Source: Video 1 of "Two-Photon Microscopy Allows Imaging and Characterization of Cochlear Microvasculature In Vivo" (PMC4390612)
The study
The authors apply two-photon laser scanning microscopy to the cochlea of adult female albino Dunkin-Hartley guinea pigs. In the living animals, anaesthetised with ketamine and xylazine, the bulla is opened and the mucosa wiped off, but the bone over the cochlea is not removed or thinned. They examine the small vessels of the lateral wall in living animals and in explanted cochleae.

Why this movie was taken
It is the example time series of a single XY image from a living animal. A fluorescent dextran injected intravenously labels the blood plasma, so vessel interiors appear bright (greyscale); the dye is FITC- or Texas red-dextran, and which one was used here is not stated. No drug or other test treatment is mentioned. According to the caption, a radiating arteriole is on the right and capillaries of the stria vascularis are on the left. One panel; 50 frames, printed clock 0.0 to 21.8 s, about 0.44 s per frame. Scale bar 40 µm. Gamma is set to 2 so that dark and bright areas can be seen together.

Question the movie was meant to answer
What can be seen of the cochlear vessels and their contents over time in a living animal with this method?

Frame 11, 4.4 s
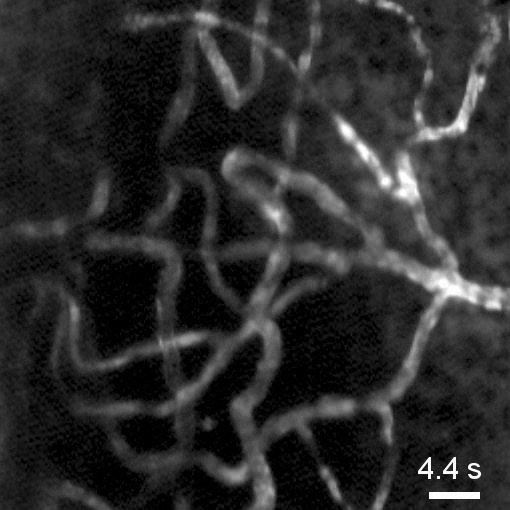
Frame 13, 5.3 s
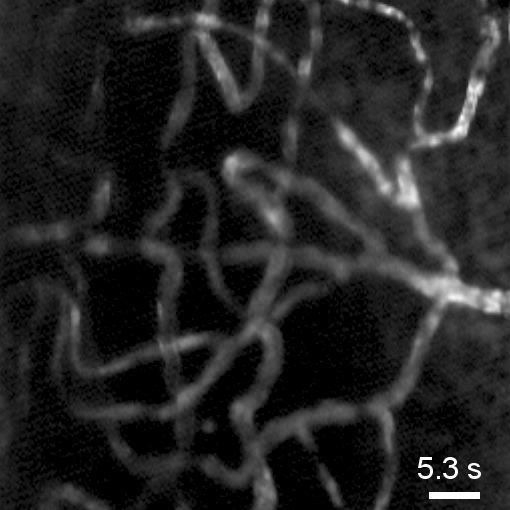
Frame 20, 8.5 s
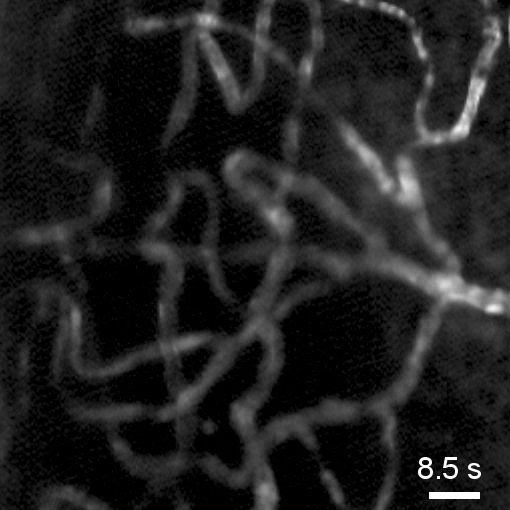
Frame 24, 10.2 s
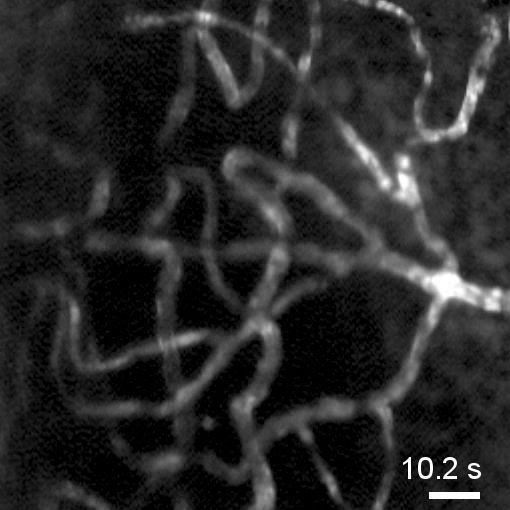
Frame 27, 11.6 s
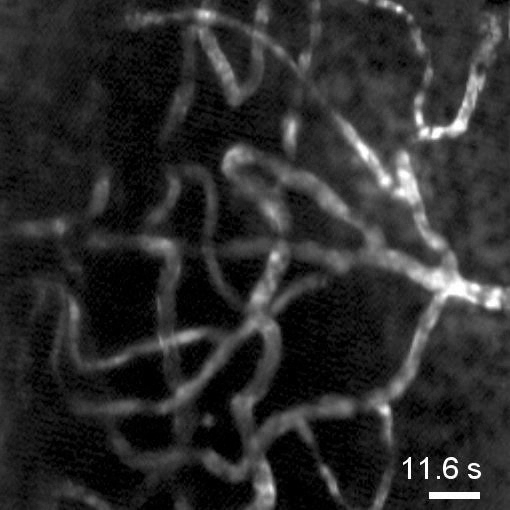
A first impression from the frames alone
A bright luminal front retreats slowly, leaving a tapered segment and then only a thin thread. Seen: the limb is bright along about 65 µm at the start and about 35-40 µm at the end, by rough reading of the close-ups. The stria-facing part looks tapered at about 10-14 s. From about 16.5 s the bright part ends bluntly and a faint thin thread continues toward the upper stria. The loss continues through both focus recoveries (about 10 and 19 s), while the rest of the limb stays bright. The mean retreat is only 1-1.5 µm/s, far below the 50-190 µm/s estimated for plasma elsewhere in this movie. The tapered stage weakens the earlier note that the outline does not narrow. Inference: possible causes are a slowly advancing red-cell column or leukocyte in a nearly stalled vessel, with the thread as residual plasma beside it; a local contraction (for example by a pericyte); or a slow local tilt out of the plane. Spontaneous stalling or focal narrowing in the lateral wall without a stimulus would be notable.

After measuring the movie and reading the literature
Plasma signal slowly fades in one quiet vessel
In a living guinea pig's inner ear, the dye signal fades over about 15 seconds from one end of a single, unusually still small vessel, perhaps because blood cells creep in, the vessel closes, or it bends out of view; the movie cannot decide which.

What could not be tested comes first: there is no z-stack, no cell or pericyte label and no second movie, so the cause stays open. The test that could be run on narrowing came out against it.

What is seen is firm but single. Beside an arteriolar side branch in the cochlear wall of a living guinea pig, a bright dye-filled limb loses signal from its stria-facing end. The bright length shrinks from about 69 to 43 µm, on average 1.1-1.4 µm/s, and stops near a fixed notch. At recovered focus the lost part keeps about a quarter of its signal (204 to 48 grey levels), while the same vessel 20 µm away is unchanged (179 to 175). I divided the field into 94 segments of about 23 µm. Only this one changes strongly (-1.03 in log2; next -0.30), and it ranks lowest in all four frame-set comparisons. Ligament texture beside it is recovered (correlation 0.96), so global defocus and bleaching do not explain it.

The first reader's wording needs two changes. The loss is a graded fade at each place, under way at the tip before frame 11, not a sharp front. The leftover thread is dim, not measurably thin: fitted width does not fall (9.1-9.4 µm early, 9.9-11.0 late), although 4.5-5.5 µm vessels can be measured.

The surviving limb is unusually still. Its two lower pieces rank first and third of 94 for least flicker, first and second of 24 bright ones; a pixel-level version overlapped the quiet end of other vessels. Stall is therefore an inference, since cell-poor plasma could flow unseen.

Blood cells creeping into a stalled, plasma-filled lumen fit best (about 42%), but no cell is resolved. A shift of this vessel alone out of focus is next (about 22%): the slight late widening favours it, and a nearby segment dips a little too. Local closure (about 20%) suits the taper and the pericyte-dense precapillaries of this tissue, yet a blur model predicts a narrowing that is not seen.

The paper's text and all three figures report none of this. The nearest result I opened describes spontaneous capillary stalls, mostly under 8 s, in mouse cortex. What would be new is a slow end-to-end loss of plasma signal in one unstimulated cochlear vessel. Ten abstract searches found no such account, a limited test because older cochlear intravital papers are not in the open collection. I score it a new case of a known kind, one event, for which a fast z-stack with labelled red cells and pericytes would be decisive.

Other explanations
1. Bend or shift of this vessel alone out of the focal plane, about 22%. For: dimming with equal or slightly larger width; the limb seems to leave the plane at this end; tissue drifts 7-10 px in y. The neighbour at (327,200) px also falls somewhat, -0.30 in 4-9 v 43-48 and -0.40 in 24-27 v 43-48. Against: focus recoveries do not restore it, texture beside it is recovered (0.96), no other of 94 segments changes comparably.
2. Local closure of the lumen by pericyte or muscle, about 20%. For: tapered stage, seconds time scale, fixed stop, pericyte-dense precapillaries (PMC3106013). Against: the narrowing test came out against it. A blurred-cylinder model with the measured brightness loss predicts a clear drop in FWHM (e.g. 7.75 to 5.75-6.25 µm even with a 7.5 µm lateral blur); observed widths do not drop although 4.5-5.5 µm vessels are measurable. The model assumes gamma 2 and a Gaussian blur, so this is not an exclusion.
3. Leukocyte(s) alone, about 8%: the lost length of about 26 µm exceeds one cell (established knowledge).
4. Bleaching, display, registration or unknown, about 8%: the same vessel at 72 µm is unchanged and the loss is visible without registration.

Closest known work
Nearest opened: PMC10495839 (passages): spontaneous capillary stalls in mouse cortex by two-photon, most individual events under 8 s. Same: unprompted, seconds-long flow arrest in single vessels. Differs: brain; no luminal boundary creeping within a vessel in the passages read. Left as new: one cochlear side vessel in which plasma signal is lost progressively from one end at about 1 µm/s, if optical causes are excluded.
PMC3106013 (passages): guinea pig lateral wall in vivo, pericyte-rich precapillaries, fibrocyte-evoked diameter change, mostly about 15% dilation, only very occasional contraction. Same tissue; evoked, no slow front.
PMC7806478 (passages): two-photon imaging of mouse lateral wall, intravascular crawling neutrophils after LPS; cites 30-100 µm/s strial flow in guinea pig; no stall or front found in passages.
PMC12340613 (passages): oxygen drop during single cortical stalls.
PMC3671538 (keyword search only): no match for stasis or skimming.
PMC8962364: abstract opening only. Dai 2009 (spiral-ligament pericytes): seen only as a citation in a check.

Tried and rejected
Global focus or drift as whole cause: rejected by matched-focus maps, segment ranking and texture. Bleaching: the static lower limb keeps its brightness. Measurable narrowing: not found, with thin-vessel control and blur model. Piston-like sharp edge: not found. Firm acceleration: not kept, threshold-dependent. Frames 10, 12, 28 and 32 are motion-disturbed. Flicker repeated on dim, unsaturated frames and per segment. In a check the pixel-level flicker test was weaker: limb 2.7-6.2 grey levels overlapped the quiet end of other pixels (5th percentile 3.7). Several strial capillaries are also quiet, but dimmer. The limb's V end also loses about 20% relative contrast, and its dip at 90 µm varies with focus.

